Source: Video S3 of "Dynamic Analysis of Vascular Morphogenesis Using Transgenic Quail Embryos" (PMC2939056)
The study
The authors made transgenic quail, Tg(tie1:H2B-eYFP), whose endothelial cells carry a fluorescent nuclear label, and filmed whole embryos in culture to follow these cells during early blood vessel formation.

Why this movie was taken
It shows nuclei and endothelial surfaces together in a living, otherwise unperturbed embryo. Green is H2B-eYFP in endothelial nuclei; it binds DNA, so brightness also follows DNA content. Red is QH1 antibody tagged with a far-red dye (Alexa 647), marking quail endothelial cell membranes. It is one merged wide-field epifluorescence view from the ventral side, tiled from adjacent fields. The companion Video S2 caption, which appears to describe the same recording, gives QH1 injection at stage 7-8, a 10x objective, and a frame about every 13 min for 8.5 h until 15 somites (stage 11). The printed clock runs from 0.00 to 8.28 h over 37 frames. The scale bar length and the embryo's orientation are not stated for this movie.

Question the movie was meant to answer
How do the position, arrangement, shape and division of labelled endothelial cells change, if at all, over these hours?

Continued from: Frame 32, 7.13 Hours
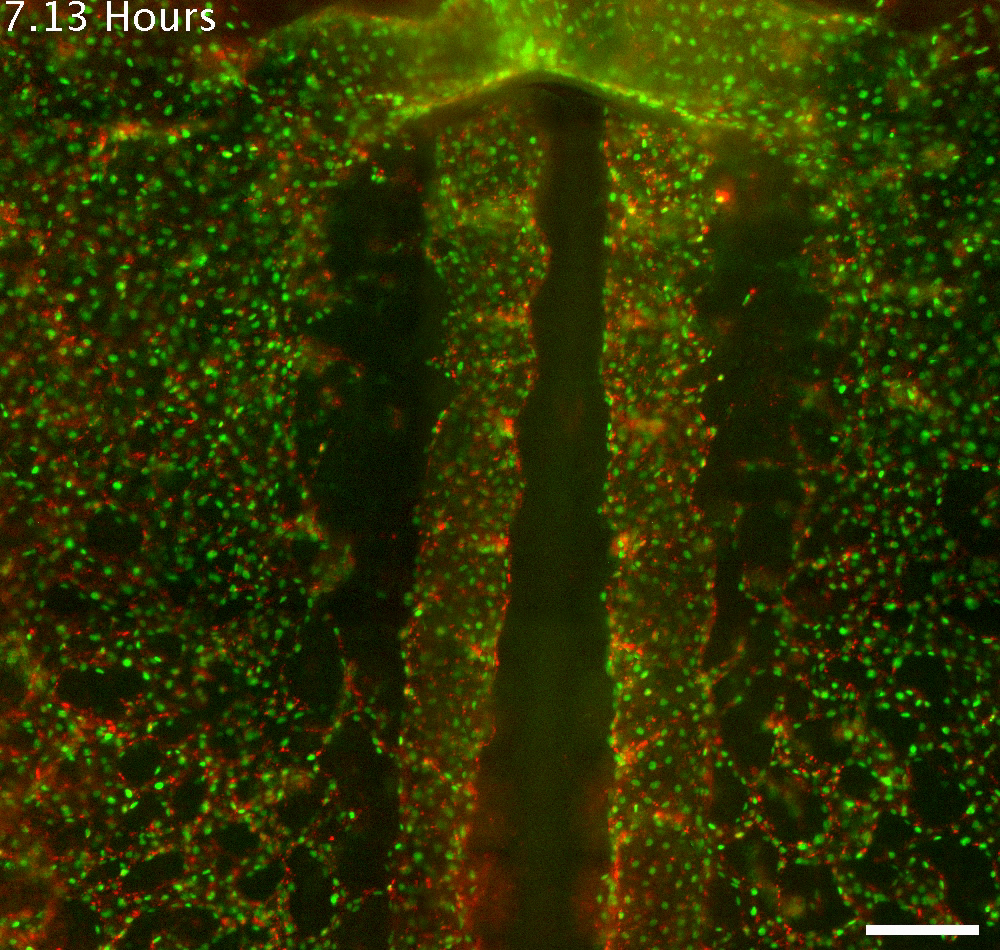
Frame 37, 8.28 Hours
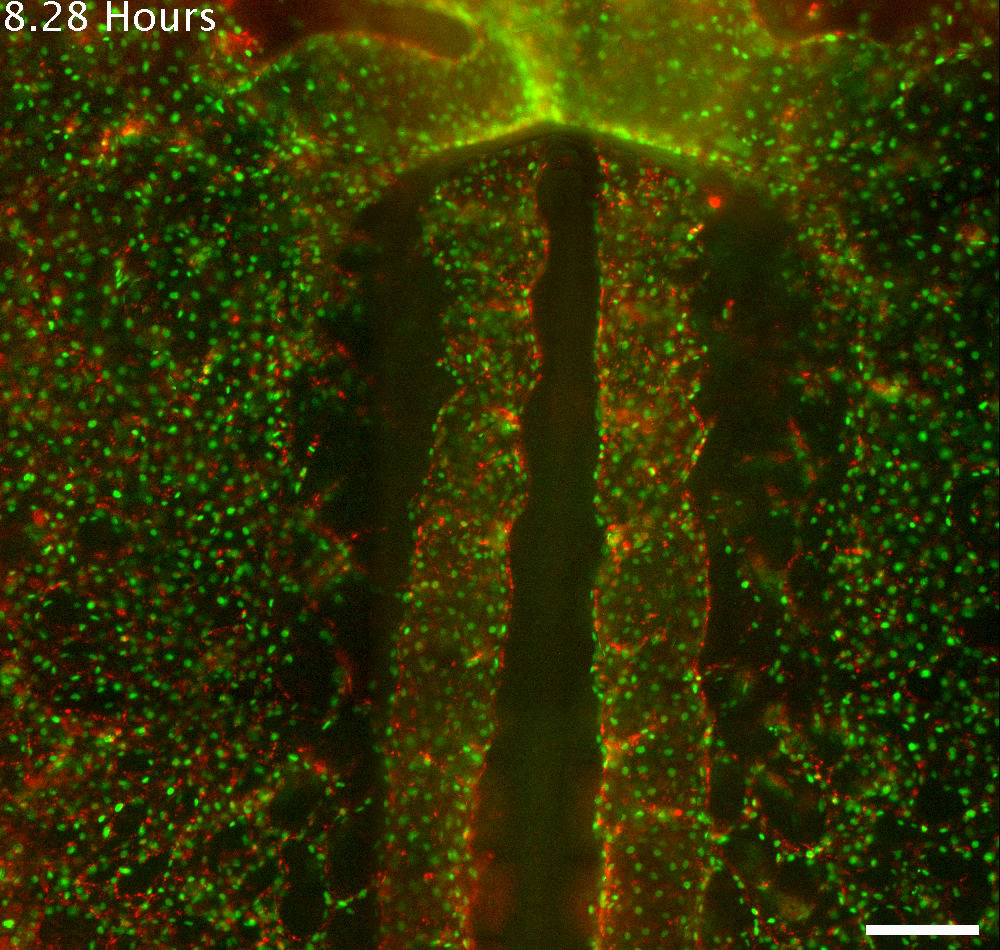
The endothelial cells are refining two aortae that are already formed, while the foregut rim keeps folding caudally, about a quarter more slowly, covering more of them; the bright QH1 spot again moves much less than the rim. Behind the rim, a bright midline stalk stands out from the nucleated sheet, bordered by a smooth-edged space that curves close to it on one side and by a smaller one farther out on the other. This probably represents vitelline veins converging on the heart inflow. No heart marker is present, but in the companion whole-embryo recording a similar stalk leads from the rim into what looks like the heart tube.

The aortae's medial margins become sharper QH1-lined edges, and the midline gap narrows by a tenth to a quarter through the trunk as both edges move inward. Shared drift cannot explain this; modest vessel widening or medial movement can. Their lateral margins remain scalloped, perhaps following somite spacing.

The caudal branch beside the once more continuous cord thins to a faint strand, suggesting further separation. The opposite plexus loses more small islands, while larger caudal ones persist, consistent with continued strand fusion. Division probably continues: a nucleus within the aorta splits into a close pair near 7.3 h.

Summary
Endothelial cells build the paired dorsal aortae by vasculogenesis: angioblasts form cords and a plexus in place, then join, fuse and remodel them. VEGF and midline BMP antagonists are known regulators from other work, but neither is visible here. At 0.00 h the cords are broken, one more than the other, and are flanked by a polygonal plexus. By 1.38 h most gaps close, the largest by a nucleated plexus branch. From 1.38 to 3.68 h small islands fill, spurs shorten or are absorbed, and the cords become broad bands. The midline gap narrows throughout. From about 2.5 h a sparse strip widens between aorta and plexus as connecting chains break up, and on one side isolated strip cells travel into the aorta (4.83–7.13 h), some dividing on the way. By 5.98 h a rim, probably the anterior intestinal portal, advances caudally over the aortae. By 8.28 h the aortae have smooth, QH1-lined medial edges and a midline gap about a third of its starting width through much of the trunk, just over half caudally, while the plexus has become sheet-like, most completely toward the head. Lumens and flow cannot be seen.

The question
The movie answers much of this. Arrangement is clear: segmented cords at 0.00 h become joined cords at 1.38 h, broad bands at 3.68 h and well-bounded aortae at 8.28 h, while plexus islands fill. Position changes too: the medial edges converge from the start and both plexuses separate from their aortae. Tissue carriage explains part of this, but cells in the sparse strip visibly migrate medially into the aorta. Shape is answered for groups of cells, through spikes and spurs that later shorten or flatten; single-cell shape is mostly unresolved once QH1 turns punctate, although isolated strip cells keep trailing QH1 processes. Division does occur: in plexus, strip and probably aorta, single nuclei condense to a bright bar and become two within one frame interval, most clearly from 2.53 to 5.98 h. Its rate, and its share of the rise in cord nuclei, cannot be given, because crowded nuclei hide most events and brightness is not calibrated to DNA content.

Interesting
1. A plexus branch, rather than the cord's blunt tip, closes the largest aortic gap (0.46–0.92 h). The aorta may therefore grow by capturing neighbouring vessels. I am fairly sure of the route, less of the cells' origin. Photoconverting branch cells and tracking them at one- to two-minute intervals would test this.

2. As the strip opens, its isolated cells do not simply die or fade: on one side several move medially to the aortic margin, and two divide on the way (4.83–7.13 h). Separation may thus feed the aorta. I am fairly sure of these paths, but not whether the cells crawl, are pulled by retracting links, or enter the wall. Confocal stacks, and cutting links with a laser to measure recoil, would separate these.

3. Evenly spaced, largely paired QH1-rich streaks cross both aortae from about 3.5 h, at roughly the spacing of paired blocks of caudal haze that are probably somites; one streak lies beside a cleft. Somites may pattern the aortic wall and intersegmental sprouts. I am fairly sure of the repetition, less of full somite register. Imaging labelled somites together with endothelium, then removing or rotating somites, would test it.

